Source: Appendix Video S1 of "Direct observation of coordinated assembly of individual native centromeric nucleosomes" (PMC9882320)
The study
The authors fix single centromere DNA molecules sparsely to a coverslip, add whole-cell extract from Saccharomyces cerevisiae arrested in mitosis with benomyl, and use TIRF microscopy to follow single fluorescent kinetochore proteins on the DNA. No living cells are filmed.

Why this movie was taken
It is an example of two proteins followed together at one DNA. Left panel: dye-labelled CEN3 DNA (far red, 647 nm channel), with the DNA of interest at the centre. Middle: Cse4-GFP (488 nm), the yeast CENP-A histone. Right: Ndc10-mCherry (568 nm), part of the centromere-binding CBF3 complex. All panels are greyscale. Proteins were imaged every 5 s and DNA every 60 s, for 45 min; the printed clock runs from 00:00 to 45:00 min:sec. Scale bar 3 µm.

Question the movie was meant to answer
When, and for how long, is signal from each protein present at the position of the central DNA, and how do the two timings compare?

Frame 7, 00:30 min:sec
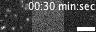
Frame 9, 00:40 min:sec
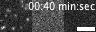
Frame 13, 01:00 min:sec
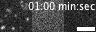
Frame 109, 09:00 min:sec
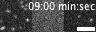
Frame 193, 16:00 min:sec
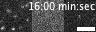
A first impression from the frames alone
Two separate centromere DNAs gain and lose Cse4 almost in step. Seen (timings from the notes' averaged traces; single displayed samples are too noisy to show it alone): the first Cse4 visit runs about 07:35-09:00 at the centre and about 07:30-09:10 at the neighbour, and the next Cse4 signal starts at about 15:50 and 15:45. Three edges agree within about 10 s in a 45 min record, although independent single-molecule binding should be uncorrelated. Only the later exit differs: the neighbour loses Cse4 at about 18:50 and the centre keeps it. Inference: a shared change in focus or evanescent-field depth may be gating the faint GFP, which would weaken the reading of a 'first short visit'. A local burst of deposition-competent Cse4-chaperone, or chance after choosing edges by eye, would also fit. The background does not explain this.

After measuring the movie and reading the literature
Two nearby centromeres gained Cse4 together, cause unproven
On two centromere DNA molecules about 2 micrometres apart, the histone Cse4 appeared twice within about 20 seconds of each other; focus changes do not explain it, none of nine other DNA pairs did the same, and coincidence remains the likeliest but unproven cause.

Budding yeast centromeres hold one Cse4 nucleosome. In this extract assay Cse4 often visits a centromere DNA briefly and sometimes later stays. The first reader noticed two DNAs about 2 micrometres apart doing this in step, and suspected that a shared focus change was switching the faint GFP on and off.

The decisive test, nearest-neighbour timing across the roughly 1,000 DNAs of a field, could not be run here, and the test that could be run came out against my preferred reading, chance: corrected over all 10 pairs available, the match has P=0.003 at +-10 s and 0.041 at +-30 s.

The timing is real. Model-based edges put Cse4 on the central DNA at 07:35-09:05 and from 15:50, and on the neighbour at 07:30-09:15 and 15:45-18:55. Both onset lags are -5 s, with intervals within 20 s. The shared exit is looser, 0-60 s, and moves with method. Signals are about 25 grey levels; empty sites give about 0.

The focus explanation fails. Ndc10 at both DNAs does flicker together early (r=0.76), and is dimmer on average in the gap. But its dips are partial and short, whereas Cse4 is missing for nearly seven minutes. In all 15 gap frames with bright central Ndc10, Cse4 stays near zero at both DNAs; in 30 later frames with dim Ndc10, central Cse4 is not reduced. Central DNA brightness does not change, and at 18:55 only the neighbour loses Cse4. Weak smoothed correlations (0.2-0.3) remain, so focus may modulate brightness slightly, but it does not make the gap. The short first visit at the centre, the paper's own Figure 2C example, is therefore not explained by focus.

What makes the two DNAs agree is untested. The match is in 1 of 10 pairs. The other nine show 1 matching edge where 0.87 is expected, including seven pairs in three other movies. The third Cse4-positive DNA joins neither event. Two fainter DNAs show small rises (4.5-6.8 levels, about 2 standard errors), too weak to count. Because the pattern was picked after looking, I leave chance at about 60%, an unidentified shared optical or processing effect at 15% and a local Cse4 burst at 12%.

The paper (PMC9882320) treats events as independent and, in the passages read, does not compare neighbours; I found no print report. This is a real coincidence in one pair, not an established effect.

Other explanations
1. Shared focus or evanescent-field gating (the reader's inference), about 5%.
For: Ndc10 brightness at both DNAs fluctuates together at about 07:05-14:35 (high-pass r=0.76), though not at 14:35-36:40 (r=-0.25). In the gap mean Ndc10 is lower than in the first visit (centre 33 vs 45; neighbour 53 vs 120), and the bottom-left DNA dims (174 to 146). Later, smoothed Cse4 and Ndc10 at the centre covary weakly (r=0.23-0.34), and smoothed Cse4 at the two DNAs covaries weakly while both are on at 15:50-18:45 (r=0.28; unsmoothed 0.02).
Against: the dips are partial and last a minute or so; the gap lasts nearly 7 min. At 13:20-14:20 central Ndc10 is 51.5 (first visit 45.1), yet Cse4 is 1.6+-2.3 and 1.1+-2.2. In all 15 gap frames with bright central Ndc10, Cse4 is 2.9+-2.7 and 4.5+-2.0. Later, with dim Ndc10 (30 frames), central Cse4 is 24.9+-2.5, not reduced. Central DNA brightness is 69, 69, 67 before, in and after the gap. At 18:55 only the neighbour loses Cse4. Ndc10 width is mostly 0.9-1.0 px in the gap, with outliers 0.66 and 1.32.

2. Some unidentified shared optical or processing effect, about 15%. For: one other DNA (20,27) has a faint rise in the first visit (6.8+-2.8) and a weak model state at 06:10-08:50; the left-edge DNA has 4.5+-2.3 in the second. Against: the bottom-left and bottom DNAs show nothing in either window, and background steps at the four edges are 0.1-0.8 grey levels (typical 0.54).

3. Local burst of Cse4-Scm3, or one particle seeding both DNAs, about 12%. Could give matching onsets, not a matching exit; the third DNA did not respond. Scm3 not imaged: untested.

4. Ndc10 arriving at both DNAs at about 06:00 and 06:50, narrowing the eligible time, about 6%. Cannot set 10 s agreement at 15:50.

5. Drift or misregistration, about 2%. DNA, Ndc10 and Cse4 centroids move together.

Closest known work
Nearest: PMC9882320 (opened, source). Same assay and same central DNA; no comparison between neighbouring DNAs.
PMC10476280 (opened by keyword, its EMBO J version): same 'independent' wording and drift correction.
PMC11876619 (opened by keyword, later study with this assay): Cse4 with Ame1 or Scm3 on single DNAs; no between-DNA timing found by keyword.
PMC9183235 (opened by keyword, Tapqir): recommends off-target control sites for such data; no synchrony between targets in the passages read.
Left as new: only that one pair of DNAs shares two onsets; no effect is established.

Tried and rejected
- Focus gating: rejected as the cause of the gap, though a shared early modulation of Ndc10 is present.
- Illumination step, drift, noise events: not supported.
- Simple multiplication of P by ten pairs, used in my first draft, was wrong: the proper corrected test gives 0.003-0.041, which counts against chance.
- Repeat in other pairs: none of 9.
- Excluded: the upper-left DNAs, which the clock covers in the Cse4 panel. A check returned nothing and was rerun as a check.
- Limits: 8-bit crops, only three clearly Cse4-positive DNAs in this field, low signal in the S4 lower panel. Edge calls in other movies used the same model, on 3 to 4 Cse4-positive DNAs or fewer each.

